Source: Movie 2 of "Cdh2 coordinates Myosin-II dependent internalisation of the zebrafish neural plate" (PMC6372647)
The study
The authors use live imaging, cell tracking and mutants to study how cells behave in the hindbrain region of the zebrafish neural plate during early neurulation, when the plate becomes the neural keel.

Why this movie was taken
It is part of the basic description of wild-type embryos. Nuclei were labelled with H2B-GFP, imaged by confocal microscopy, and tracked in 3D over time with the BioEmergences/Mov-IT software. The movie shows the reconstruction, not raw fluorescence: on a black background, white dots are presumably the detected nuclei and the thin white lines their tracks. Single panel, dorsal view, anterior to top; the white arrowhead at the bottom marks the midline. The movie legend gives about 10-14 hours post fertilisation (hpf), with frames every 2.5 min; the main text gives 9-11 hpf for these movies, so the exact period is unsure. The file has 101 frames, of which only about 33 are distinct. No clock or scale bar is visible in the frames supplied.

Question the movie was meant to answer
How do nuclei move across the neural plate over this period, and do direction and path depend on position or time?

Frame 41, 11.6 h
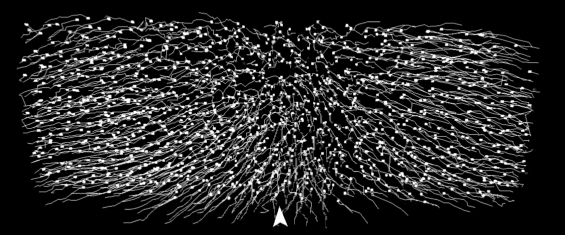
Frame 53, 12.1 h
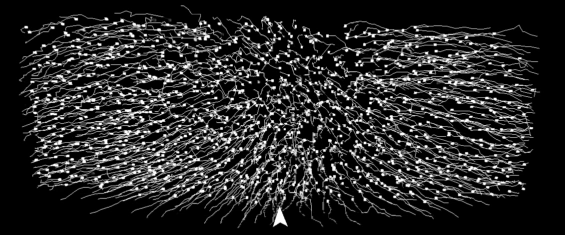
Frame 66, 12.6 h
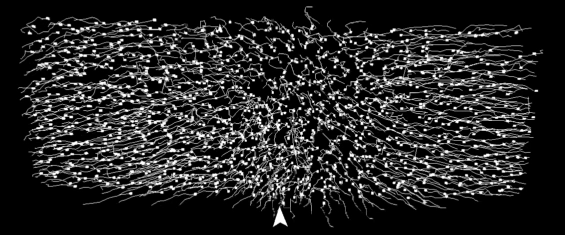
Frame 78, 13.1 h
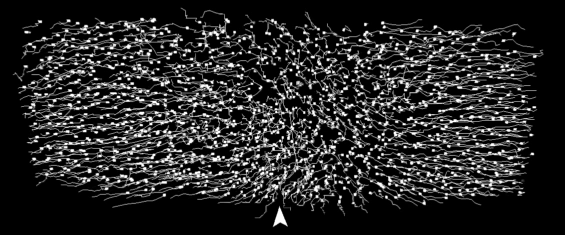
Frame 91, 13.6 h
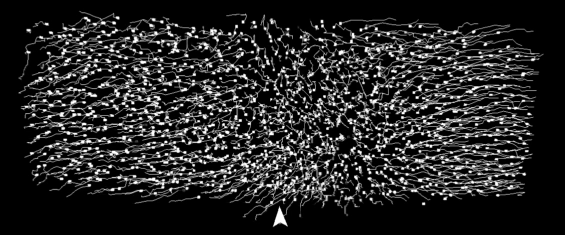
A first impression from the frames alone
The midline tissue shortens head to tail while it narrows, yet nuclei do not pile up anteriorly. Seen: from about 11.6 h anterior midline nuclei stop and then creep backward while posterior ones still move headward, and both flanks keep delivering cells. The anterior midline nevertheless stays sparser than the posterior midline. Known: a small axial shortening linked to internalisation has been reported in the hindbrain plate, so the sign of the strain is not new. Inferred: nuclei leave the imaged plane mainly anteriorly, so the internalisation sink may be graded along the axis. Loss of detection at depth would look similar.

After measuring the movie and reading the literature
Hindbrain plate shortens head-to-tail while it narrows
In one zebrafish embryo the middle part of the future hindbrain is squeezed along the head-to-tail axis from the start of the movie while cells move in from the sides, but the movie cannot show that cells sink inward mainly at the head end.

As the zebrafish hindbrain plate becomes a keel, cells stream to the midline and dive. The first reader saw anterior midline nuclei stop and creep backward while posterior ones advance, saw the front stay sparse, and inferred that nuclei leave mainly there. What that inference needs, depth velocity by axial position, is not in the file, so it stays undecided.

The motion is real. Anterior midline nuclei go from -1.0 px/step (headward) to +0.6 and +0.9, while posterior ones still move headward. But shortening does not begin then: the midline gradient is negative in 30 of 32 steps, with the same mean before and after. What changes is the overall headward motion, whose loss the paper reports.

Nor is shortening special to the midline. Strips beside it shorten as strongly (32 of 32 and 31 of 32 steps), those further out less, the far flanks not at all; only late is it strongest at the midline. This withdraws my first claim that it is medial only. The lateral surface movie pointed the other way (3 of 14 pairs shortening), so the movies disagree.

In the one other wild-type medial movie, 14 of 14 frame pairs shorten; in the one cdh2 mutant movie, 5 of 15 do. A tighter link gate keeps the contrast (10 of 14, 4 of 15), but in an inner window the wild-type value falls to -5.0+-7.3, 9 of 14. Pairs are not embryos, so dependence on Cdh2 is a hint.

The sparse front is partly there. The anterior-to-posterior ratio at the midline falls from about 1.2 to 0.7, but the right flank ends at 0.8 and the left dips to 0.7. The posterior fills while the anterior stays flat. One budget gives more loss in the anterior and middle than posterior midline; a direct count puts the largest loss in the middle with errors as large as the effect. Medial surface profiles do not shrink more at the front.

If the field is 351 um wide, dot density fits a projection of the tracked volume. A sinking nucleus would then remain visible, and missing dots would mean lost detection, the edge or uneven supply. Short trails support poor detection early, not late.

The paper's dorsal tracks show the dark notch without comment; its mutant figure plots cell area and alignment, not tissue length. A 2025 study already reports about 10% axial loss with 25% narrowing, associated with internalisation. What is left is a strain profile in one embryo and an untested mutant hint.

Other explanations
A. GRADED SINK, stronger anteriorly (about 20%). For: midline growth plus divergence, steps 4-32, gives -0.033 anterior, -0.029 middle, -0.011 posterior per step, each about +-0.007 (advection of the density gradient not removed). Against: counted flux, steps 8-20, gives -0.020+-0.022, -0.035+-0.022, -0.006+-0.021, largest in the middle; steps 20-32 show nothing. In Movie 3 profiles shrank at least as much at the bottom (686 to 347 px2) as at the top (616 to 425; anterior assumed up).

B. FIELD EDGE OR CURVATURE alone (about 15%). For: the front row is sparse at most positions. Against: the deficit persists without edge rows.

C. WHOLE-FIELD DRIFT OR ROTATION. Can explain the change in sign of vy, so 'creeping backward' depends on the frame; cannot explain dvy/dy.

D. DOT MERGING. Unlikely: it removes more dots where they are dense, so it hides the difference.

E. CHANCE OR FIELD DIFFERENCES for the mutant contrast. Movie 3 against Movie 8: p 0.001 (full), 0.006 (tight gate), 0.03 (inner), 0.017 time-matched, but frame pairs within one embryo are not independent embryos.

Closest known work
NEAREST: PMC12509490 (passages opened; Dev Dyn 2025). Same tissue and stage: 3 cohorts, midline to about 70 um lateral, lose about 25% ML and 10% AP; about 30% of cells internalise, mostly near the midline; area loss correlates with internalisation. Same: sign of axial strain, its breadth, and its association with internalisation. It also reports less surface shrinkage in cdh2 mutants. Left as new: strain as a profile across the plate, its constancy over time, and a single-embryo hint that a cdh2 mutant lacks axial shortening.

PMC12227548 (passages opened; Nat Commun 2025): opposed midline flows meeting at a stagnation point with internalisation in the anterior neural plate at about 8.5 hpf. Same: flow geometry. Differs: forebrain, gastrulation, mesendoderm-driven.

PMC4022452 (passages opened): convergence needs mesoderm; no axial strain in passages read.

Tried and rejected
Onset of shortening at 11.6 h: rejected. Confinement to the midline: rejected within Movie 2; Movie 4 suggested it (+9.2+-5.8, or +5.5+-5.6 in the inner window, 5 of 13 negative), so the two movies disagree on lateral tissue. Counting track ends: unlinked fractions in and out are about equal (0.15-0.27) and resolution of +-0.02 per step is no better than the loss sought, so uninformative. Strict dot detection missed many dots, replaced. Whole-pixel correlation agreed in sign with a check. Controls: imposed strain -12 recovered as -10.6 to -12.3. Movie 3 dvx/dx changes with the gate (-86 to -60), so its ML value is unreliable. Absolute rates not given: 33 steps fit either about 82 min or 4 h.

